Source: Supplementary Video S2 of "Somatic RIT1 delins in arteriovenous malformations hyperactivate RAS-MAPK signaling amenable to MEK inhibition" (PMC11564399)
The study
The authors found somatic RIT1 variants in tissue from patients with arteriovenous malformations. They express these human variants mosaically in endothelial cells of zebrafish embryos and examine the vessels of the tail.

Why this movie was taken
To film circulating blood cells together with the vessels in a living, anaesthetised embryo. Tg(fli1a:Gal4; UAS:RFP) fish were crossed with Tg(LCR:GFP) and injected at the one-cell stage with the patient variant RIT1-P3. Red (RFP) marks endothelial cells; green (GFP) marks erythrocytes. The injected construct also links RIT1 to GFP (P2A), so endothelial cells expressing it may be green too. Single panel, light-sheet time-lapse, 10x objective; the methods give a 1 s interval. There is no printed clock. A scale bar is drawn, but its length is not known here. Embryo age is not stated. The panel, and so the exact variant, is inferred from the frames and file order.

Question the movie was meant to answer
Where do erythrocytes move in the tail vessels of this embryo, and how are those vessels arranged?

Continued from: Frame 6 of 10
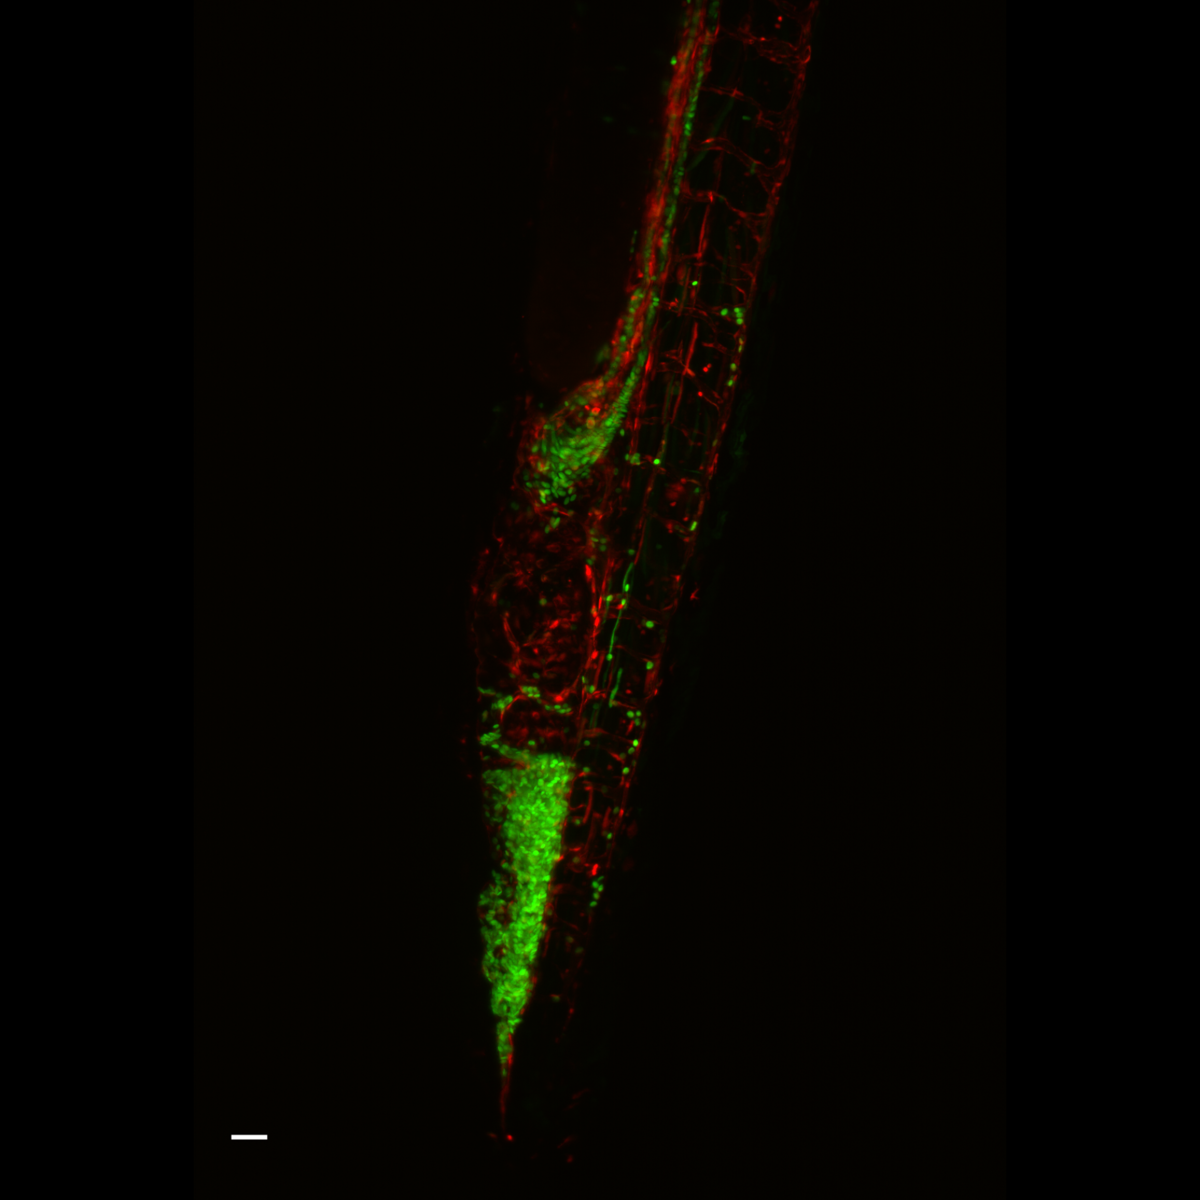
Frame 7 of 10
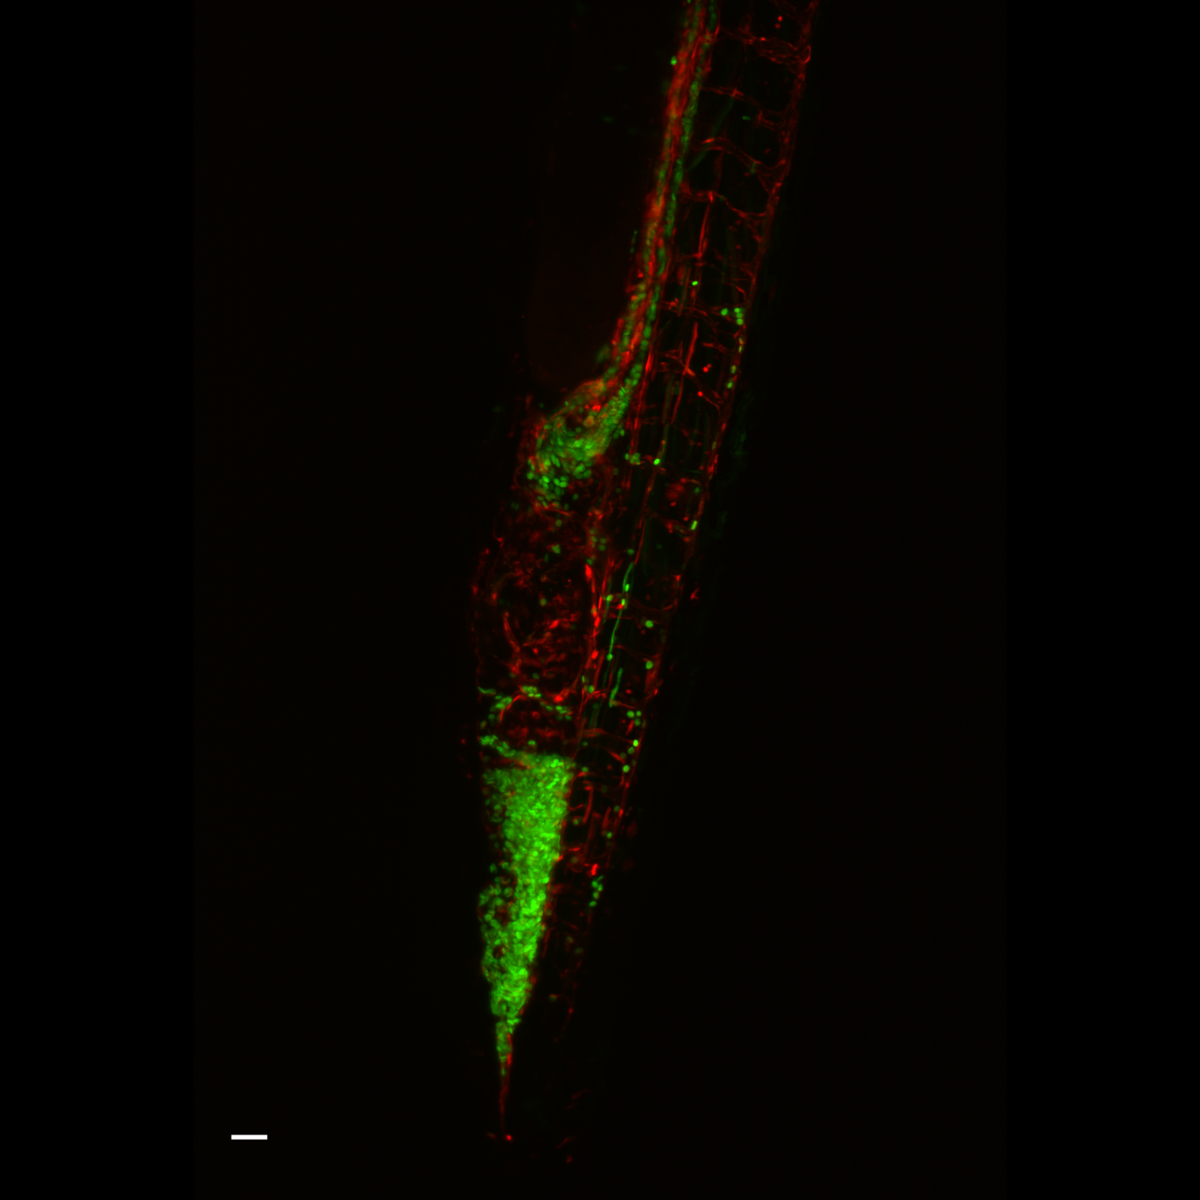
The blood that broke out of the pocket is travelling tailward into the tangled network. The bright little group that lay just beyond the strand is no longer there, but a matching group, with a fainter companion, now lies about three cell lengths deeper, and another erythrocyte follows in the gap behind it. The match is by brightness and spacing, yet a group advancing as its old position empties fits forward flow better than cells being drawn back. A pace of a few cell lengths per interval is far slower than the axial stream, as expected downstream of a narrow outlet.

The heart is still feeding the pocket in pulses. In the dorsal column, erythrocytes that were packed crosswise like stacked coins are now rounder and more widely spaced, with gaps upstream, and they crowd into several rows only where the vessel opens into the pocket. Such crowding is expected where a narrow artery widens and flow slows. The ventral limb still holds a file of erythrocytes running beside the dorsal column into the trunk, again favouring an artery-to-vein turn, though its direction remains unread.

The distal pool creeps on tailward, and the tail-end cluster does not move. The advancing cells are still far from the pool.

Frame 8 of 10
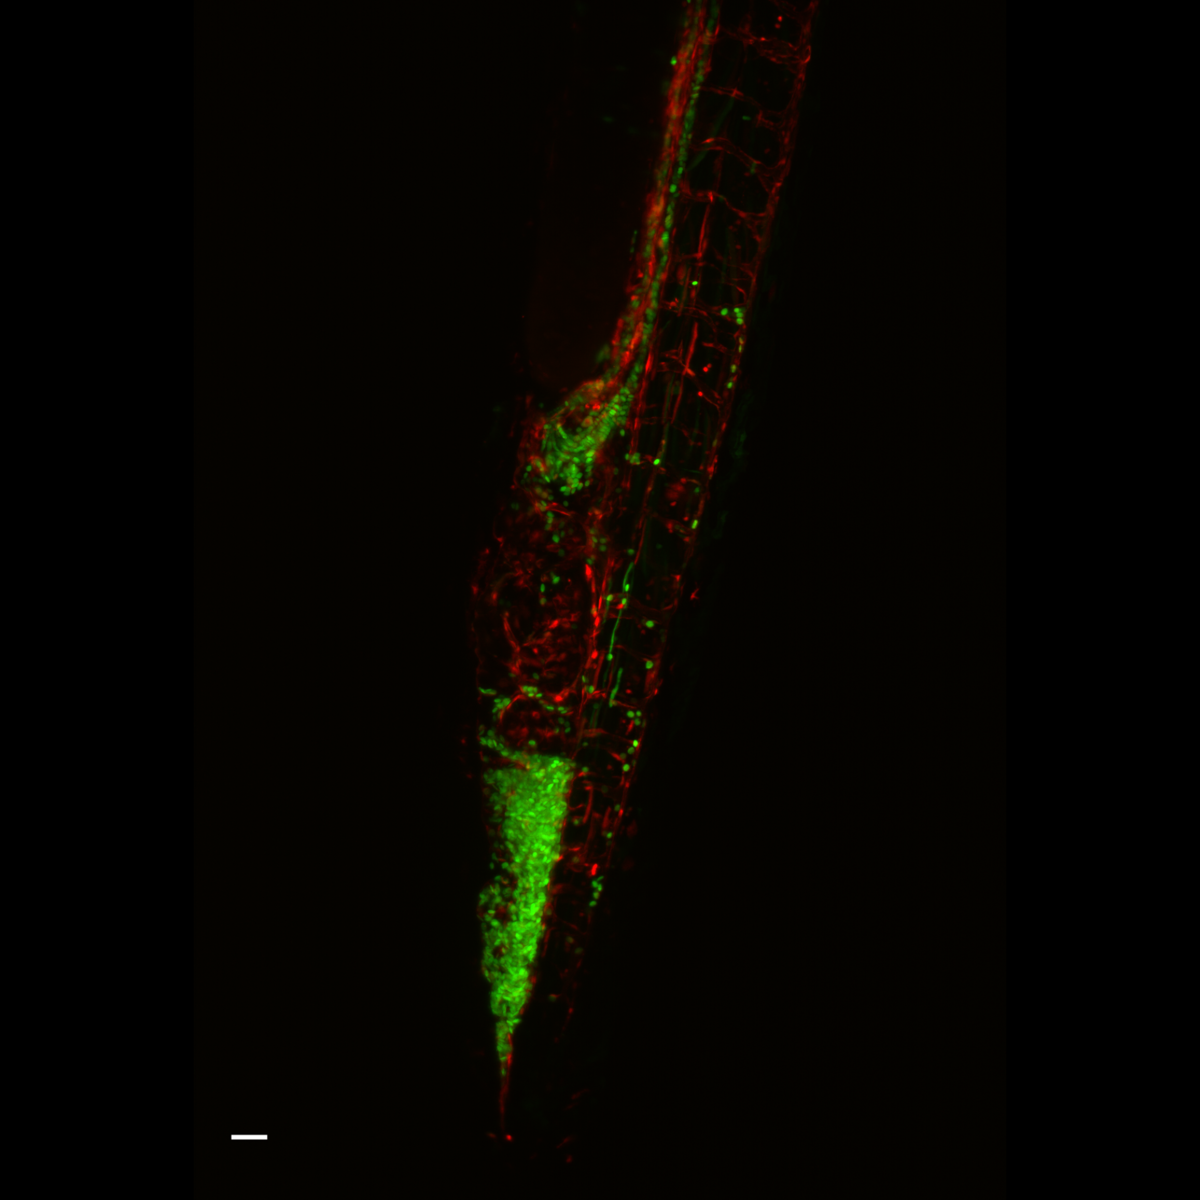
The leak from the pocket has become a running stream. The leading group and its companion have each moved another three or so cell lengths tailward through the tangled network, and a broken file of erythrocytes now trails behind them from the strand at the pocket's tailward edge. Several cells following one path in order make a real outlet likely, one that has stayed open since the first cells crossed. The front has not reached the distal pool.

A few erythrocytes have also come loose beside the endothelial island just headward of the pool, on its dorsal side, while the channel around the island's ventral side continues to empty. These cells are ahead of the new stream, so they probably come from the small clusters already lodged there and are settling toward the pool.

Most blood still follows the bend. Erythrocytes at the dorsal entrance are again tightly stacked and lie in sharper curved rows around the endothelial core, as expected when inflow picks up after the looser phase. The pocket's ventral-tailward corner has thinned, with its cells regrouped more centrally, and the ventral limb looks somewhat sparser, so filling still fluctuates and the turn's direction stays unread.

The tail-end cluster has not moved.

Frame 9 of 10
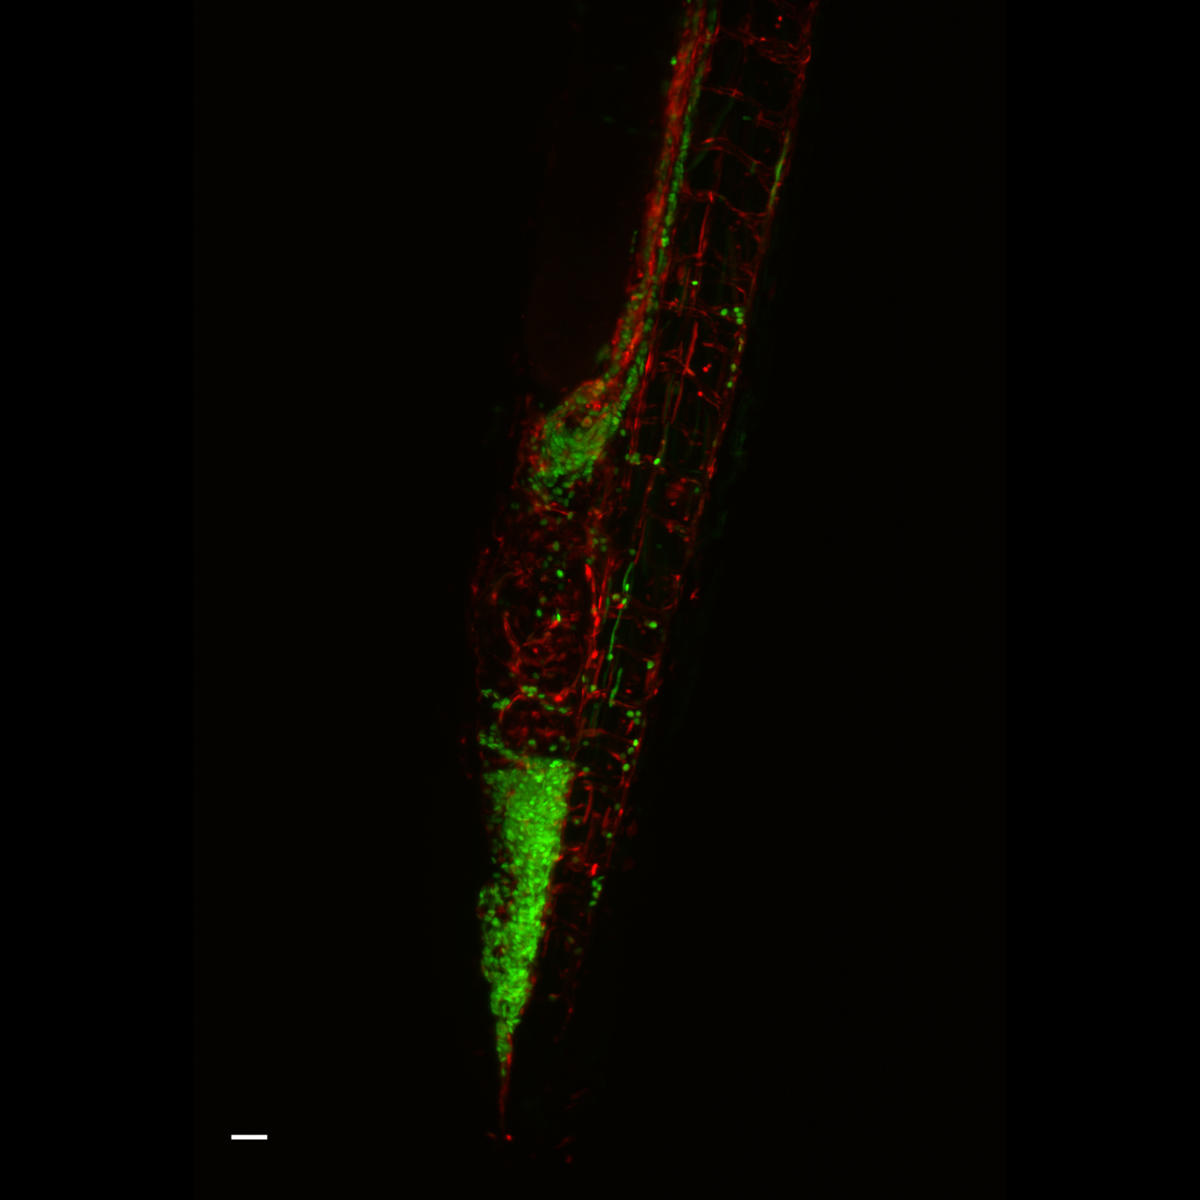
Blood has begun to move again in dorsal branches that had seemed plugged. The elongated erythrocyte lodged where an intersegmental vessel meets the dorsal longitudinal vessel, beside the network, is gone. In the same interval a long GFP streak, about ten cell lengths, fills part of that vessel farther toward the head. It is probably one or more erythrocytes smeared by moving during the exposure. The dislodged cell may be among them, but the streak carries several cells' worth of signal and the path between is not seen, so this is a guess. Two erythrocytes in intersegmental vessels beside the network have also edged dorsally by about half a cell length.

The stream in the network keeps advancing: its leading group lies about four cell lengths farther tailward, and brighter single cells follow. The opened outlet may be what restores pressure to these branches, but their timing is the only evidence. The file near the strand has spread into separate cells.

In the pocket, the group at the tailward edge has loosened toward the ventral corner, and the sharp rows around the core have blurred into a smoother arc, as pulsatile turning flow would produce. The distal pool's headward edge recedes a little more, and the tail-end cluster is still stuck.

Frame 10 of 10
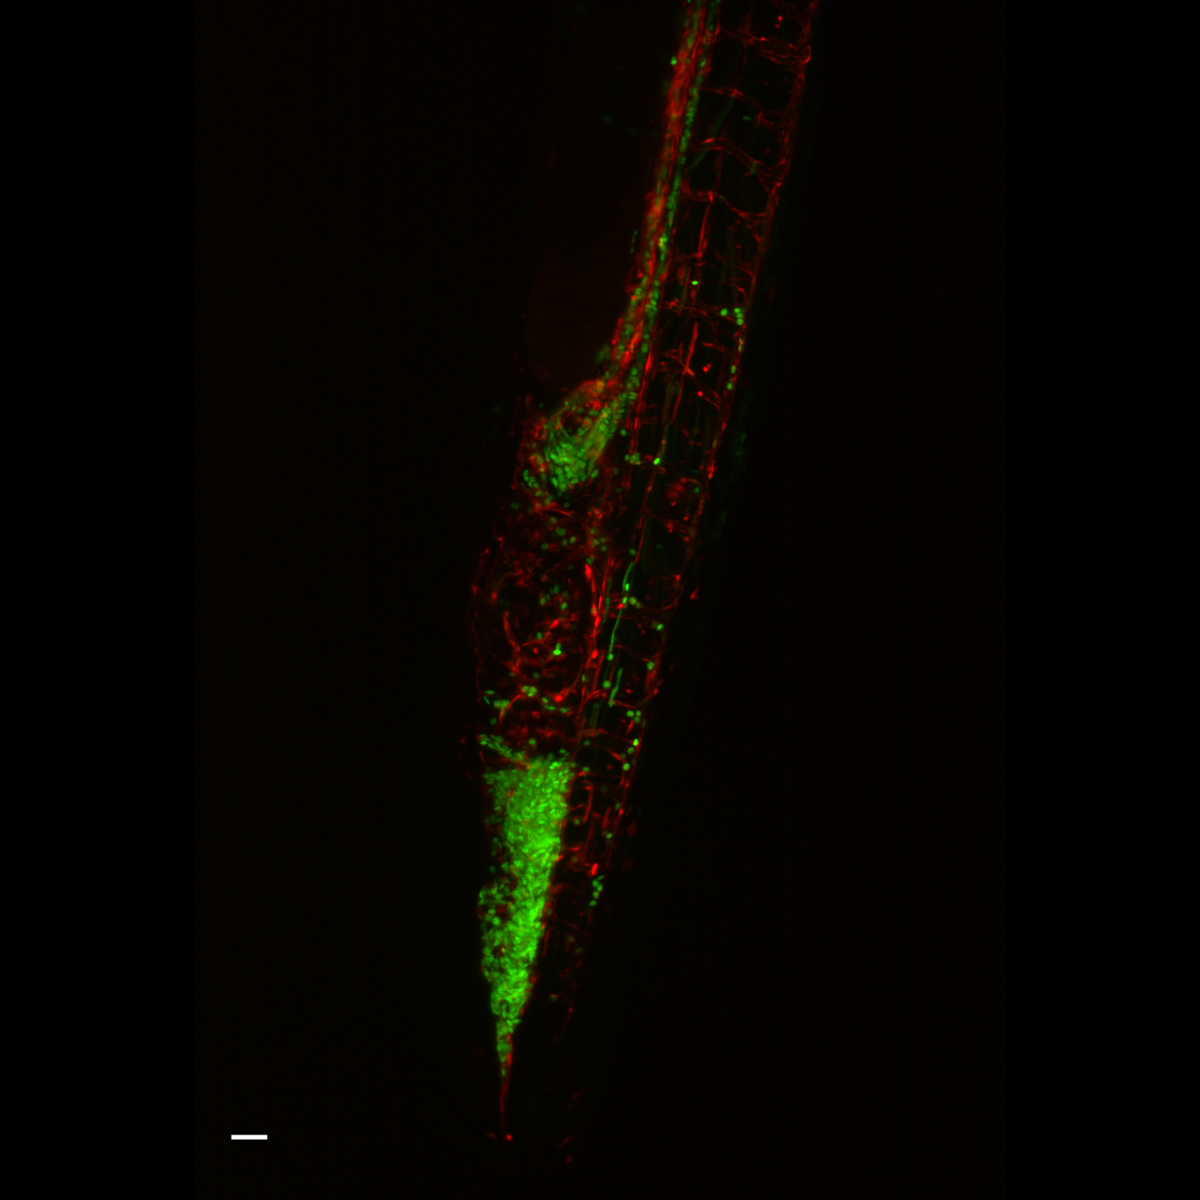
Intersegmental vessels beside the tangled network are now clearly carrying erythrocytes. Next to the fixed GFP strand, the cell that had begun to edge dorsally is gone from its ventral side and a pair lies just dorsal to the strand. A second cell farther tailward has moved dorsally by almost a cell length, and a third, lodged at the base of the trunk muscle until now, has jumped by more than one. Several branches moving dorsally together fit arterial pressure pushing blood up from the axial vessels. The cluster near the tail end remains stuck.

The dorsal longitudinal streak has vanished within one interval, which fits passing erythrocytes better than a lodged or construct-expressing cell.

The leading group in the network has advanced another three to four cell lengths, past the middle of the network, with more cells following, but it has not reached the distal pool. A few loose erythrocytes have come to rest at the pool's headward edge from beside the island, so the pool gains some cells even as it compacts.

In the pocket, erythrocytes are stacked again at the dorsal entrance and curve around the core. Overall, an early artery-to-vein turn, a slow tailward leak and a settling distal pool are the best reading; the direction of the turn and the role of RIT1 are not shown.

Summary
In this zebrafish tail, axial vessels bring erythrocytes to a pocket near the end of the yolk extension. There they curve around an endothelial core, beside a second, ventral file that runs back along the trunk. The cells keep rearranging while the RFP-marked endothelium stays put, as expected for pulsatile flow. The best reading is an early artery-to-vein turn. The nominal interval is 1 s, but without a clock I give frame numbers.

The swollen network beyond the pocket holds few erythrocytes at first. Cells crowd the pocket's tailward edge at frame 5, a few cross its bordering strand at frame 6, and the leading group then advances about three to four cell lengths per interval through frame 10, with others following. This is slow tailward flow through an outlet. The packed distal pool is not static: its middle creeps tailward by about three cell lengths over the movie, its headward edge recedes by more than one, and its tip stays fixed, so it compacts. Dorsally, one cell creeps headward until it is lost at frame 6, a lodged cell disappears and a streak passes at frame 9, and several intersegmental cells move dorsally at frames 9–10. The cluster near the tail end stays stuck.

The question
The movie answers much of it. It shows the arrangement: axial vessels lead to a rounded pocket, followed by a tangled ventral network, a widened, erythrocyte-packed distal space, and formed intersegmental and dorsal vessels (frame 1 onward). Fast turnover is confined to the axial vessels and pocket. Tailward movement can be followed in the network (frames 6–10) and, much more slowly, in the distal pool (all intervals).

The direction of the turn and a direct artery-to-vein connection remain inferred, because axial cells move too far between frames and vessels overlap in depth. In the paper's companion movie of an uninjected fish, blood moves throughout the imaged aorta, vein and intersegmental vessels, whereas in the companion RIT1-P2 fish movement is concentrated in the proximal lesion and little is seen distally, as here. That comparison supports a proximal shunt. Mosaic activating BRAF and MAP2K1 variants also produce vascular malformations in zebrafish, those with BRAF mostly in the caudal vein plexus (PMC5873857). This movie, with one fish and no separate RIT1 readout, still cannot attribute the defect to the variant.

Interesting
1. The leak starts just after cells crowd the pocket's edge, and plugged dorsal branches move again by frame 9. Pressure may have forced open a narrow channel and restored perfusion downstream, or cardiac output may have risen and driven both. Fairly sure of the advance, unsure of the cause. Longer, faster volumetric imaging with heartbeat gating, plus injected fluorescent dextran, would separate these.

2. The distal pool compacts tailward. Erythrocytes probably settle there because the shunt leaves too little flow to carry them, helped by gravity if the fish was held head-up; plasma draining through gaps too narrow for cells could also pack them. Its sliding cells argue against a solid clot, except perhaps at the fixed tip. Sure of the creep, moderately sure of settling. Turning the fish, dextran and a thrombocyte reporter would test this.

3. Long, thin GFP strands beside intersegmental vessels stay fixed while nearby erythrocytes shift. They may be construct-expressing cells, endothelial or otherwise, rather than blood. Fairly sure they are not flowing, unsure of identity. Imaging construct-injected fish without LCR:GFP, with endothelial and neuronal markers, would tell, and would show whether such cells also line the pocket.

